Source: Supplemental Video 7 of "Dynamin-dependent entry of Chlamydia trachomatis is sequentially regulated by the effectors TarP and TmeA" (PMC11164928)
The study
The authors film cultured cells while the infectious form of the bacterium, the elementary body (EB), enters them. They compare wild-type bacteria with mutants lacking TarP or TmeA, two proteins the bacterium injects into the host cell and that act on host actin, and follow host actin and the host GTPase dynamin 2.

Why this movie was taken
To compare the strains side by side in live Cos7 cells (monkey kidney, fibroblast-like) without drug (label "Mock"). Three panels: left, wild-type (CTL2 WT); middle, ΔTmeA (no TmeA); right, ΔTarP (no TarP). Colours differ: on the left actin is green (GFP-actin) and bacteria are red; in the middle and right actin is red (mRuby-LifeAct) and bacteria are green. Bacteria were added at 20 per cell. Spinning disk confocal, one image every 20 s for 30 min according to the legend; no clock or scale bar is visible in the frames supplied, and panel magnifications may differ.

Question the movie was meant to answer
What does host actin do, where and when, around bacteria of each strain that contact the cell?

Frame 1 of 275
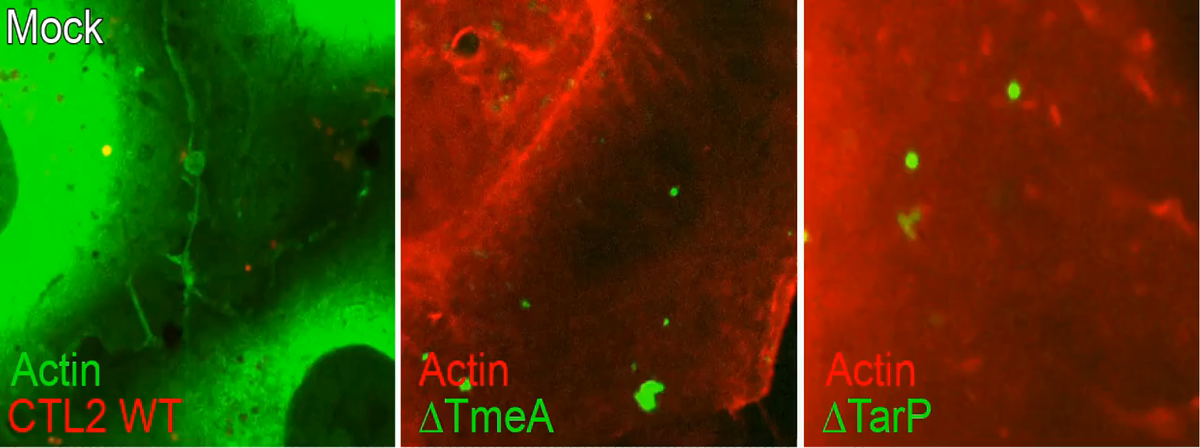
Chlamydial elementary bodies are resting on or near Cos7 cells, and none yet has a distinct actin collar or cup that I can resolve. From other work, an EB that touches a cell injects TarP and TmeA through its type III secretion system. TarP nucleates and bundles actin directly and also signals through Rac and WAVE to Arp2/3, while TmeA activates N-WASP, which also drives Arp2/3. The branched actin they build reshapes the membrane around the EB, and dynamin 2 can help sever the resulting vesicle. Removing one effector at a time asks how much each contributes to the local actin burst, and to its timing.

The host cytoskeleton is already organised: the cell given ΔTmeA has a thick actin bundle, an actin-rich margin and fine projections, and the cell given ΔTarP has short actin streaks, most lying away from bacteria. These are probably the cells' own adhesions, fibres or ruffles. EBs are scattered singly, with one large ΔTmeA aggregate. The wild-type EB over the bright, probably thick, perinuclear region overlaps diffuse GFP-actin, which alone does not show recruitment. A single confocal plane cannot tell attached from internalised EBs, so transient actin enrichment at a bacterium is the change to watch for.

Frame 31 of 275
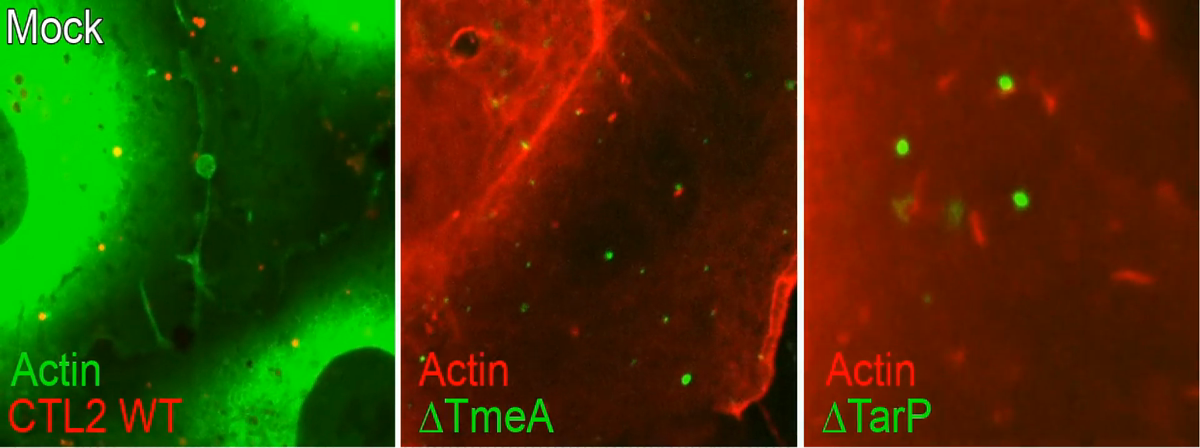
ΔTmeA bacteria give the first entry-like actin bursts, while EBs keep settling in all three panels. A small single ΔTmeA EB lands bare just outside the thick actin bundle; within about a minute intense actin covers it, and by the end the actin is shrinking and the EB fading. Another, near the cell margin, lands bare, gains a compact spot for about 40 s, then loses it. An EB bare since the start gains an adjoining spot at the end, while a more central newcomer stays bare. Bacterium first and confined actin second fits assembly ordered by the EB, probably through TarP. A few puncta form where no EB is visible, so some may be the host's own. The large ΔTmeA aggregate disappears early and was probably only loosely held.

One ΔTarP EB gains a weak actin patch on one side, which persists; its two bright neighbours gain none. TmeA–N-WASP signalling could produce it, but host streaks also form and lengthen away from EBs, so chance overlap remains possible. Wild-type newcomers hold their positions without a separate collar, though bright GFP-actin could hide weak recruitment. Fading of an EB could mean entry or loss of focus.

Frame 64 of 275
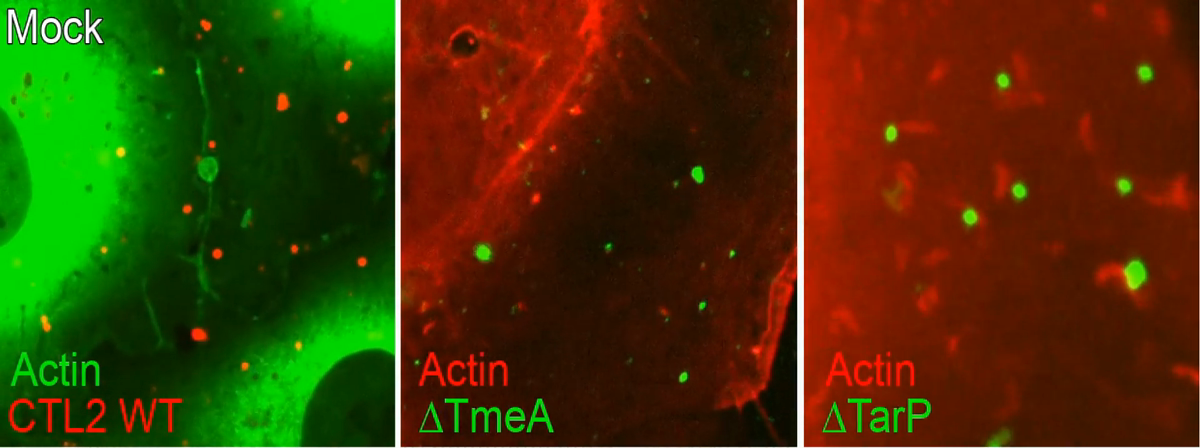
Actin bursts multiply around single ΔTmeA EBs. The EB just outside the thick bundle, bare when the interval began, is soon buried in intense actin that lasts to the end. Two EBs that had waited bare for more than 4 min respond too. One gains a strong burst for about 1 min and is nearly lost from view with it; the other is flanked by bright actin for about 2 min but stays visible. Some EBs are thus drawn out of view as their actin falls, as entry would do, while others provoke actin without leaving. The ΔTmeA EB noted earlier loses most of its adjoining spot and dims, while larger newcomers stay bare. TarP is the likely driver of these confined bursts.

One wild-type EB near the thin process, bare since landing, gains a compact GFP-actin focus midway, beside an older focus that it did not cause. Most other wild-type newcomers remain bare.

Around ΔTarP, a bare central EB gains a one-sided patch that becomes a streak and separates slightly from it, perhaps through TmeA. An EB and a larger clump landed by existing streaks; the first streak fades, the second thickens and curves against the clump. Host streaks also change away from bacteria.

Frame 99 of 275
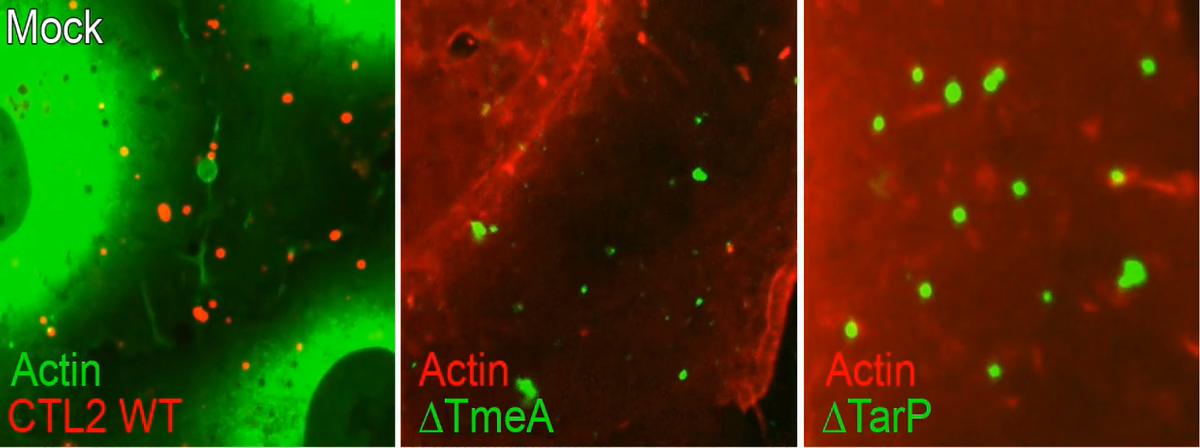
Actin bursts around single ΔTmeA EBs are now at their most frequent, with about eleven new foci in under 4 min. Two examples show the sequence. An EB that had waited bare for over 4 min gains compact, intense actin for about 1.3 min, then both vanish; another brightens with actin for under a minute and dims afterwards. The long burst near the thick bundle also collapses after about 6 min, and its EB fades with it. Bare EBs elsewhere stay visible, so loss follows the actin burst rather than a shift of the whole focal plane. This fits actin-driven uptake without TmeA, probably through TarP, although one plane cannot prove entry. A brighter ΔTmeA EB has just begun its own burst.

The wild-type EB that gained a focus dims to under half while actin remains there, and a second, bare for about 5 min, has actin starting beside it.

At a long-bare ΔTarP EB, a host streak lengthens and bridges to it, and by the end the EB overlaps a patch while the streak narrows. TmeA could have recruited that actin, but the streak was there first. The curved streak at the large ΔTarP clump shrinks to almost nothing although the clump stays. Most other ΔTarP EBs lack a distinct collar.

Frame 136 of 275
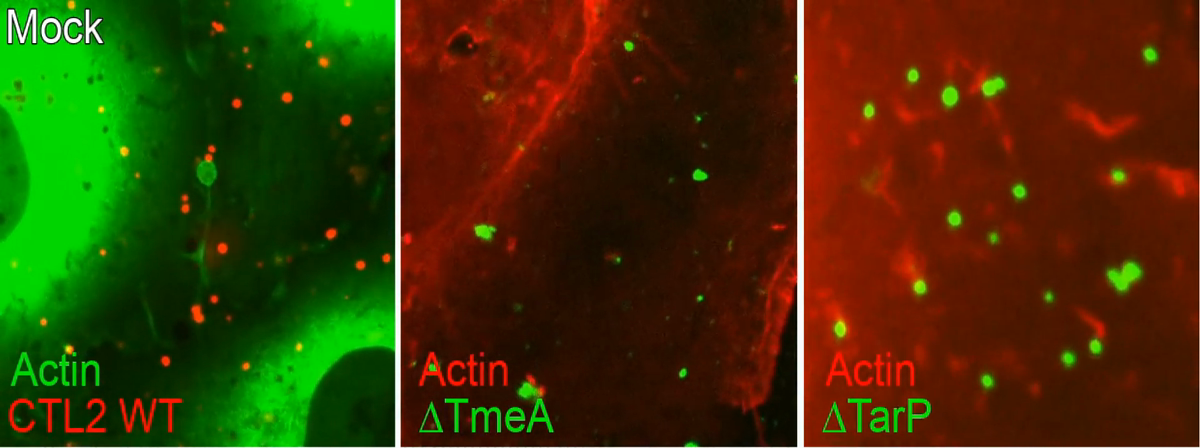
A wild-type EB completes the sequence of waiting, actin burst and disappearance. Actin that had just begun beside it grows into a bright, elongated focus for about 2 min. The EB falls to roughly a fifth of its earlier brightness, then actin and EB both fade, while other wild-type EBs stay sharp. This is what uptake would look like, although leaving the focal plane for another reason cannot be excluded.

New ΔTmeA bursts become rarer. Those under way finish: intense actin near the cell's far edge and beside the fine projections grows, then subsides with no sharp EB left behind. A compact burst rises late near one ΔTmeA aggregate, apparently at a faint single EB, and patches form on another aggregate's edge. Recruitment therefore continues without TmeA, probably through TarP.

One ΔTarP EB that sat bare gains an actin streak on one side that broadens into a diffuse patch by the end. Because the EB was there first, this fits assembly without TarP, perhaps through TmeA and N-WASP–Arp2/3. The earlier ΔTarP candidate weakens: its actin fades while the EB stays. Other streaks are host-driven; one thickens away from any bacterium, and another forms before EBs settle near it.

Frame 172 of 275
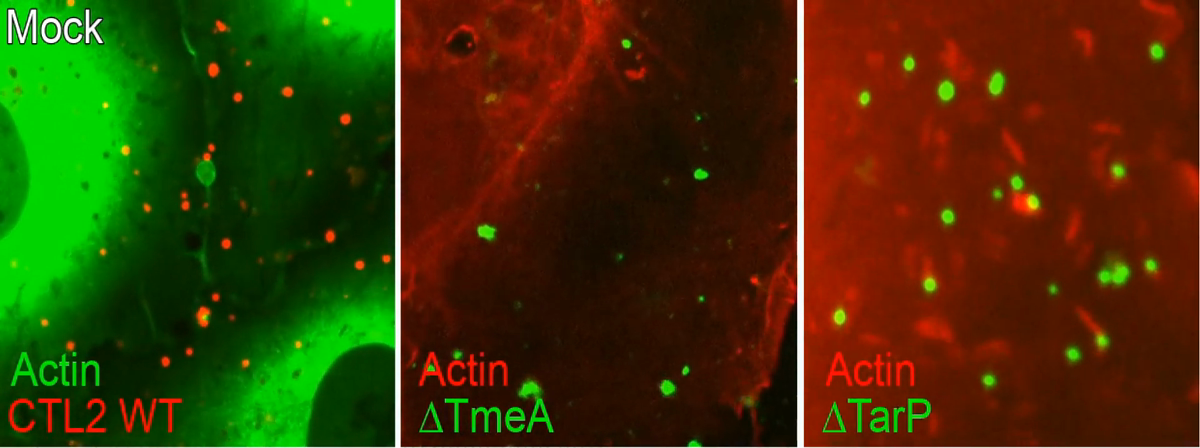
The clearest ΔTarP actin response so far forms around a late arrival. It settles beside a central EB early in the interval and stays bare for most of it. Then actin begins to overlap it, and by the end it carries an intense one-sided patch, while its close neighbour gains little. A bacterium waiting before a sudden burst fits assembly triggered by that EB without TarP, probably through TmeA and N-WASP–Arp2/3, though host streaks are still remodelling nearby. The ΔTarP patch reported last time enlarges, then mostly disappears while its EB stays. Actin also overlaps the large ΔTarP clump midway, then weakens.

Around ΔTmeA, one more compact burst rises at a faint, long-bare single EB, lasts under 2 min and leaves neither actin nor EB visible, as uptake would. The patches on one aggregate strengthen, then fade past midway, while the spot near the other goes early; both aggregates stay, so actin alone does not bring in a large clump. A curved actin structure grows near another ΔTmeA EB without enclosing it, so it may be host-driven.

A wild-type aggregate passes without attaching. One wild-type EB gains a spot for under a minute and stays sharp. A wild-type cluster near the thin process overlaps bright GFP-actin by the end.

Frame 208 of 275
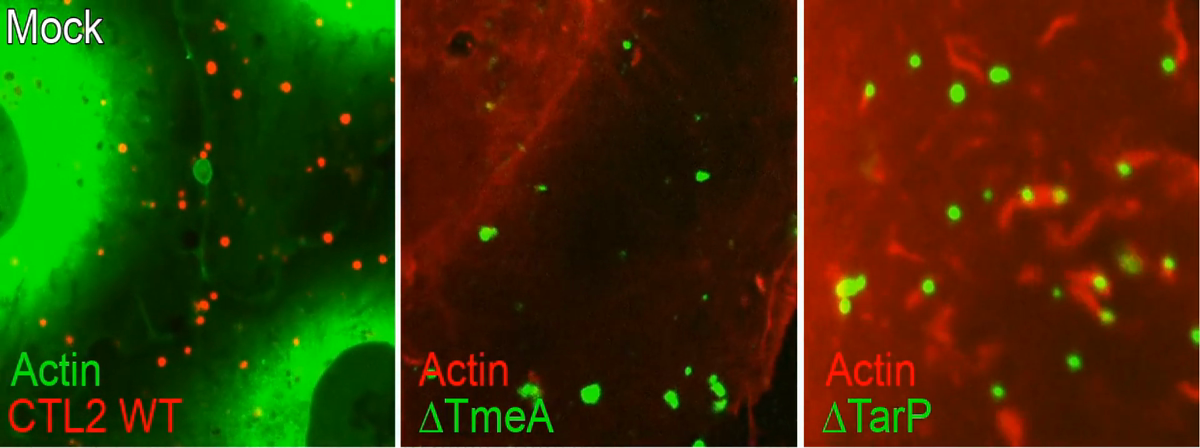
The ΔTarP response seen last time spreads to a neighbouring EB instead of staying confined. The patch beside the first EB extends as a curved band towards its once-bare neighbour, thins, then rebuilds around that neighbour, so by the end actin spans both EBs and trails beyond them. This broad, renewed assembly supports an actin response without TarP, probably through TmeA, N-WASP and Arp2/3. A second EB, bare for most of the interval, gains an intense one-sided patch at the very end, though an older streak ended close by. Streaks also lengthen and multiply away from bacteria, so this host cell is remodelling broadly. A neighbouring ΔTarP clump briefly overlaps weak actin, then blurs, perhaps leaving the focal plane.

A wild-type EB responds in a tighter pattern. After sitting bare since before the interval, it gains a compact GFP-actin focus no wider than a few EBs; the focus lasts about 2 min, and EB and actin vanish together while neighbours stay sharp. This is consistent with uptake. The wild-type cluster loses its actin early and separates, leaving sharp bacteria behind.

New ΔTmeA aggregates attach without distinct actin. One bright actin structure waxes and wanes beside an attached ΔTmeA EB that stays put.

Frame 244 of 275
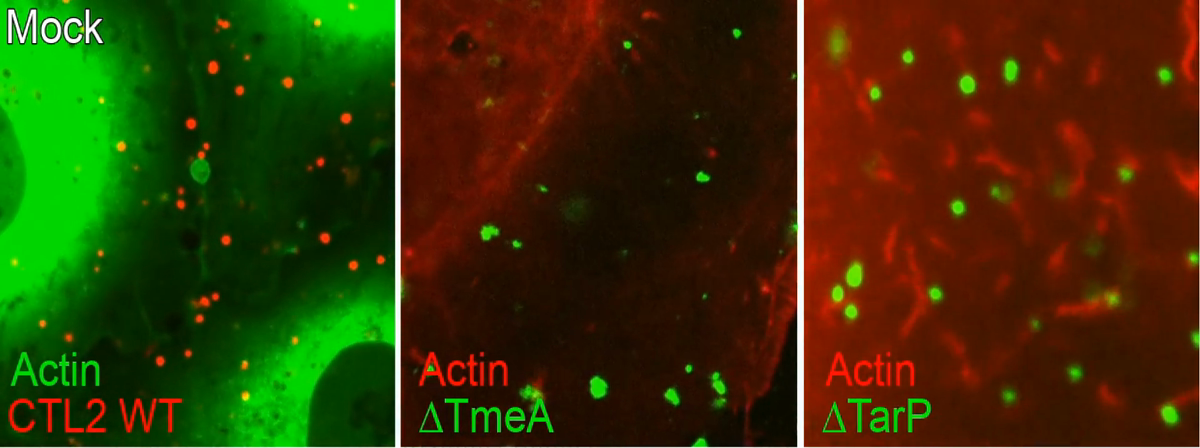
The actin around the ΔTarP EBs is now being taken down, and the bacteria change as it goes. The band spanning the pair collapses early, and the two EBs turn dim and blurred within about 1.5 min of each other. One then stays near its old place, while the other creeps about two EB widths towards a small neighbour. The second response first spreads to include a small neighbouring EB, then thins into a streak between the outer bacteria. As it thins, the EB that carried the intense patch dims too; the streak later pulls away from the small EB and shortens.

Burst, actin loss and then defocusing fits EBs being drawn deeper, probably entry without TarP. Several bare EBs stay sharp, which supports this. Partial lifting could also blur them, and new host streaks away from bacteria still limit attribution to TmeA.

A wild-type EB repeats its strain's tighter pattern. A compact actin focus flares beside it for about 2.5 min, and it has dimmed markedly by the end, while most wild-type EBs hold position and stay bright.

One ΔTmeA aggregate appears only briefly, and a small newcomer attaches late without distinct actin.

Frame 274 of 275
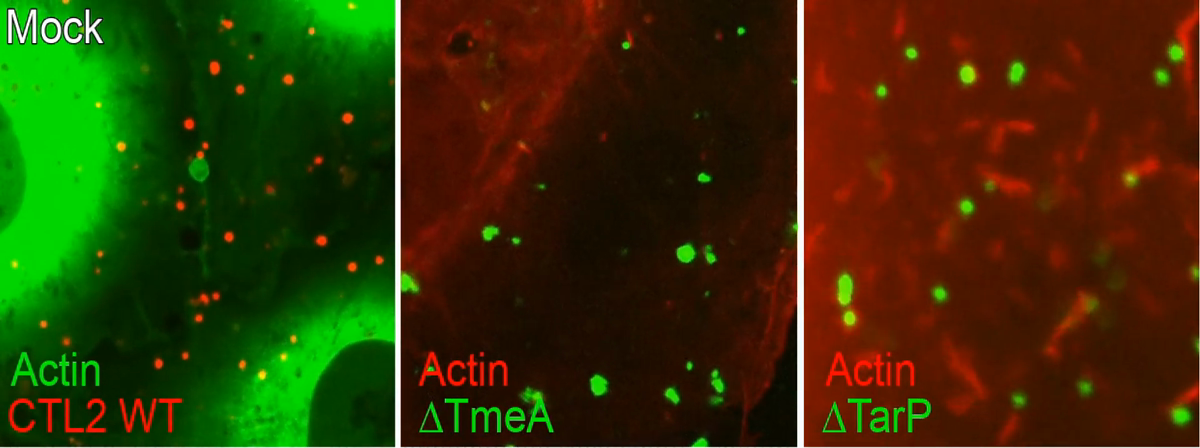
Actin around the ΔTarP EBs rebuilds, and another bacterium leaves the focal plane. The small EB that the streak had pulled away from gains its own patch, then dims and is lost from view. The streak, still anchored at the outer EB, lengthens towards that site and broadens as its anchor EB blurs. This repeats burst then defocus, consistent with entry without TarP, though not proof of it.

One dimmed member of the earlier ΔTarP pair now travels steadily past its small neighbour to a sharp EB, while that neighbour and the sharp EB stay put. A bacterium that moves only after its burst has ended is probably internalised and being transported, although drift above the cell could look similar. Two long-bare EBs now overlap weak actin, while host streaks keep changing elsewhere.

A faint wild-type EB gains a brief, intense GFP-actin focus early in the interval; the focus shifts slightly and fades by the end. Most other wild-type EBs hardly change. A drifting ΔTmeA aggregate settles midway and a smaller one lands beside it late, both without distinct actin.

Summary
An EB that touches a host cell is known from other work to inject TarP and TmeA. TarP signals to Arp2/3 and formins, while TmeA reaches Arp2/3 through N-WASP. The actin they build helps fold the membrane around the bacterium. The film holds 91 distinct images, about three frames each, matching one every 20 s for 30 min.

EBs settled on the cells in all three panels, and most never gained distinct actin. Single ΔTmeA EBs gave compact, intense bursts, most of them in the first 11 min (frames 14-99): an EB sat bare, typically for 1-5 min, actin covered or flanked it for about 1-2 min, and in most cases actin and EB then faded together. A few wild-type EBs did the same at about 5, 11, 20 and 24 min (frames 50-68, 98-122, 182-203, 215-245). Around ΔTarP, broader one-sided patches formed, the clearest from about 18 min (frame 167). It spread between two EBs by 23 min (frame 208) and dispersed as both blurred; one then travelled through the field. These sequences are consistent with entry, but no frame proves it.

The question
Actin collects beside bacteria of all three strains, but in different shapes. In ΔTmeA, about 37 strong foci formed outside the thick bundle, 25 of them before frame 99, with a median half-height duration of 1.7 min. Bacterial signal was already at the site in 28 of 36 testable cases, against 8% of random places, so chance is a poor explanation. In ten bursts followed singly, the EB fell to about a third of its brightness, whereas bare EBs kept about 80%. Four wild-type EBs fell to about a fifth to a third during similarly compact bursts, while bare ones did not change. Recruitment and probable uptake thus continue without TmeA, most likely through TarP. ΔTarP patches spread over several EB widths, rebuilt and trailed for about 5 min (best at frame 208), though some host streaks were there first. This agrees with reports that TarP confines its actin network, leaving mini-ruffles and blooms in its absence (PMC12203932). With one field per strain, different probes, bright GFP-actin and possible magnification differences, the movie cannot rank recruitment frequency or strength.

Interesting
First, actin streaks across the ΔTarP host cell roughly double, including away from EBs, and peak near frame 215. The bacteria may provoke cell-wide Rac or ruffling activity, or the cell may be remodelling adhesions or responding to light. I am confident of the increase, not of its cause. Uninfected cells filmed identically, with Rac and paxillin reporters, would test this.

Second, actin spans neighbouring ΔTarP EBs (frame 208), and they dim within about 1.5 min of each other; one then moves several EB widths while sharp EBs stay put (frames 220-268). Close bacteria might share a signalling patch and enter in turn, and the moving one is probably already inside. My confidence is moderate. Measuring burst probability against EB spacing, with inside-outside staining and a microtubule marker, would test it.

Third, a rounded, actin-rimmed swelling persists on the thin process in the wild-type panel while the process fades (frames 1-274). It could be a migrasome-like body, a retraction-fibre bead or a trapped vesicle. Persistence is clear, but its identity is a guess. Membrane and tetraspanin-4 labelling with z-stacks, including uninfected cells, would distinguish these.

